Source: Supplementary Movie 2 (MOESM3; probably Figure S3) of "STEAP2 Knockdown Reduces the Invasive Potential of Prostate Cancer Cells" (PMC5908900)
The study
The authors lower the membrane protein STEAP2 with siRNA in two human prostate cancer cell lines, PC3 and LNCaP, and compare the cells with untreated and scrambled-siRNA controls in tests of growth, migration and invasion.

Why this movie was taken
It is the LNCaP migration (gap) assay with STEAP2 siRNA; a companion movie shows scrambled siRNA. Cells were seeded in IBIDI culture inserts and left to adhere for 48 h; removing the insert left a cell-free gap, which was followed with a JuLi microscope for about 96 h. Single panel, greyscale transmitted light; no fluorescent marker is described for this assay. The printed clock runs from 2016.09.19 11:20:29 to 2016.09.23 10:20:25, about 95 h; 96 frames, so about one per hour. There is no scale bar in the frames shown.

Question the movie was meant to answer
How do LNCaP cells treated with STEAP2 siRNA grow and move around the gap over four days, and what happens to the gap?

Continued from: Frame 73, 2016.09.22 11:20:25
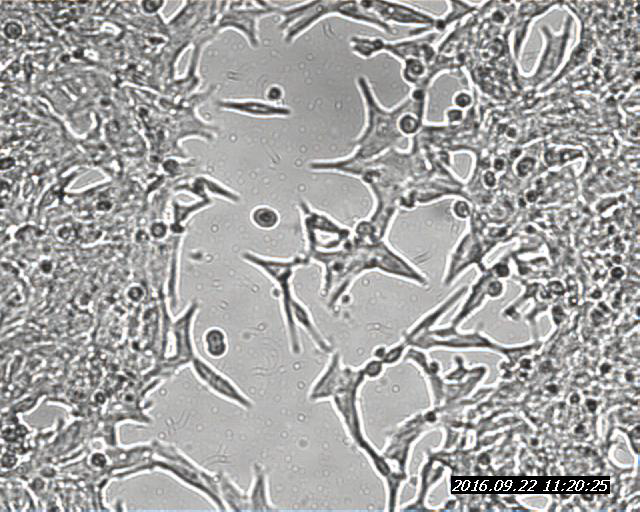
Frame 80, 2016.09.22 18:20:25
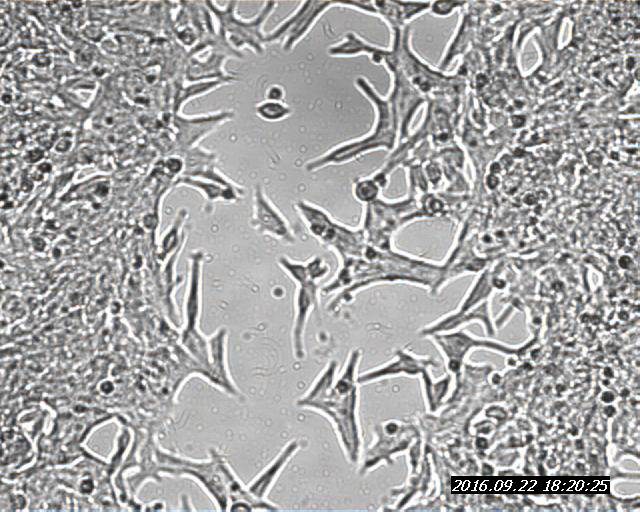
The LNCaP cells are reconnecting a broken island to the right bank while their divisions yield ambiguous numbers of daughters. The middle clump's recoiled tip re-extends as a bank cell reaches toward it; they join within about four hours, enclosing a bare loop. Opposed spreading can thus reverse the recoil. Yet the two-armed pair of spindles on its gapward side tears away late on, collapses within an hour into two rounded bodies with withdrawn arms, and respreads by the next.

The free cell that turned round again after looking two-lobed stays single and round for about three hours, then flattens into what appears to be one triangular cell. This favours failed cytokinesis, though overlapping daughters remain possible; in other cells, loss of adhesion can block the final cut and leave binucleate cells [PMC6702736]. The lower dumbbell holds its lobes for another hour, then is replaced by spread cells that join the left margin, consistent with completed division. In the lower chain, round bodies recur in pairs before spindles replace them, so division is probable there.

The upper right lamella thins and breaks, then rebuilds as a curved strand; its gapward tip barely moves. The upper free spindle contracts abruptly and stays compact without dividing. The gap remains open.

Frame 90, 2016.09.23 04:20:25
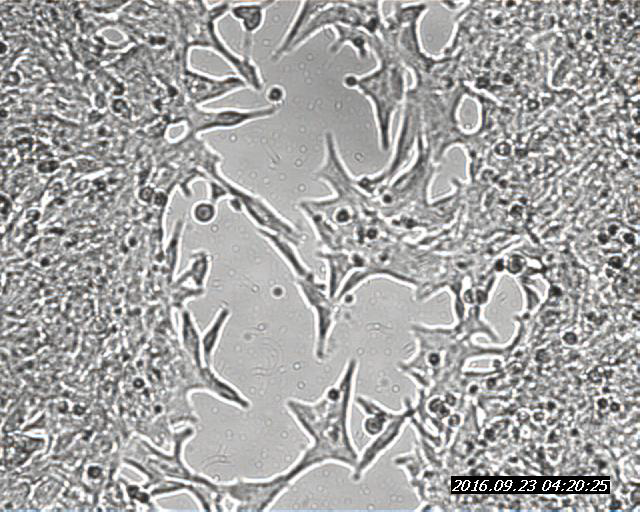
The LNCaP populations are now bridging the gap by linking cells end to end. A left marginal cell joins a free spindle and the Y-shaped middle pair within about three hours; by five hours they form a taut strand from the left bank, which by the end appears to touch the right-hand group. The lowest cell of this strand divides while it forms: it rounds by three hours, is two-lobed at four and has respread in line by five, so division can be absorbed by a bridge. Lower down, a left-bank arm stretches until it meets the lower chain, making a second apparent crossing. Contact with existing cells thus closes distance faster than either bank advances, although each bridge still borders bare substrate.

Behind the right front, the loop in the middle clump narrows to a slit by about eight hours and then fills, so spreading is consolidating this network. Division also accompanies broken contact: one cell there rounds, becomes two-lobed within an hour, then flattens raggedly as the long arm to the lower chain is lost.

The upper right tip I called an anchor lets go within two hours, so its grip was temporary. The contracted upper spindle probably respreads onto the left bank, while its round companion stays put.

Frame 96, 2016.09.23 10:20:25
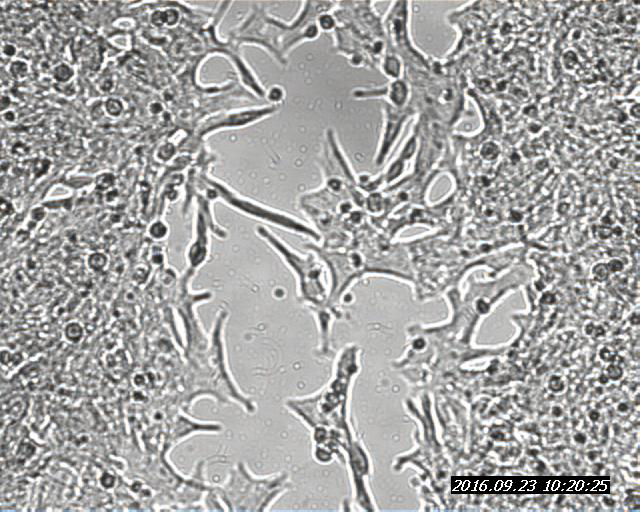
The LNCaP populations end the movie still linked by fragile bridges rather than a closed sheet. The middle crossing changes hands: within two hours its upper spindle separates from the cell below and its tip meets the right-hand group directly, and this contact holds to the end. At the top, spreading cells from both banks appear to meet around a small bare space. The lower crossing is lost in the final hour, leaving clustered rounded bodies on the chain, consistent with recoil and blebbing or with dying cells.

Cells still move and cycle. A left marginal spindle travels to a newly respread neighbour, rounds, then elongates into a strand without evident division. High on the right, a rounded cell is replaced within an hour by two bodies, a probable division.

Over four days, the banks have filled into dense layers, but net closure is partial, with repeated adhesion failure offsetting migration and proliferation. Whether STEAP2 loss causes this depends on the scramble control.

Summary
LNCaP cells fill this gap through a contest between spreading, contractile tension, weak adhesion and division. On 19 September they start as porous networks of spindles, and within three hours right-hand chains contract and break. By 20 September 01:20 they have relinked into a lattice, which tears again by 09:20; such cycles of tearing, recoil and respreading recur until the end. One left-margin division yields two daughters between 15:20 and 21:20. By 21 September 01:20 a spindle released from its tether has crossed most of the gap, the clearest sustained migration; around the same time the bare area briefly grows as the middle island fails. On 21–22 September several detached cells enter division inside the gap, while others only round up and respread. On 23 September cells join end to end into bridges, one cell dividing within the middle strand; a middle crossing holds to 10:20, but the lower is lost in the final hour. Meanwhile both banks fill into dense layers, probably by proliferation and spreading together. Roughly two-thirds of the initially bare area is covered; closure remains partial.

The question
The movie answers partly. These cells survive, divide and move, mostly in short, reversible steps, and the gap narrows unevenly without closing in 95 h. The 19 September 11:20 and 23 September 10:20 frames show the wide bare gap becoming irregular bare areas crossed by a bridge; 21 September 05:20 and 22 September 01:20 show dividing and scattered cells between. A reported doubling time near 36 h [PMC4223027] leaves room for a large contribution from growth, which cannot be separated from migration here. The movie does not show that STEAP2 loss slowed closure. In the companion scramble movie, one field filmed on other days with a wider gap, about half the bare area is covered, a similar absolute area, and the gap also stays open, without a bridge. That field has fewer free cells, but its banks began more compact. One field each cannot establish an effect in either direction; knockdown is not visible, and siRNA effects may fade over four days.

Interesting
First, daughters often separate slowly. Lobes stayed pressed together for about three hours (21 September 08:20–12:20), and one cell stayed two-lobed for about two hours, then became round (22 September 07:20–11:20) and later apparently one spread cell. Detached fibroblasts can fail the final cut and become binucleate [PMC6702736]. A free cell in the scramble movie also turns two-lobed for hours and then rounds again, so this need not involve STEAP2. I am confident of the delay, moderately of failure. Membrane and nuclear reporters with minute-scale imaging would test it in both conditions, on several coatings, since fibronectin strengthened LNCaP adhesion but slowed wound closure while laminin sped it [PMC4223027].

Second, the spindle crossed only after its tether parted (20 September 21:20 to 21 September 01:20), while the still-linked leader beside it stayed put. Rear attachment may limit migration, although other freed cells did not travel. Confidence is moderate for one cell; laser-cutting tethers and tracking the freed cells would test it.

Third, a broken bridge was rebuilt in line with faint strands (20 September 09:20–15:20). Retraction fibres may guide reconnection. Confidence is low to moderate; membrane labelling, then cutting strands before reconnection, would test it.

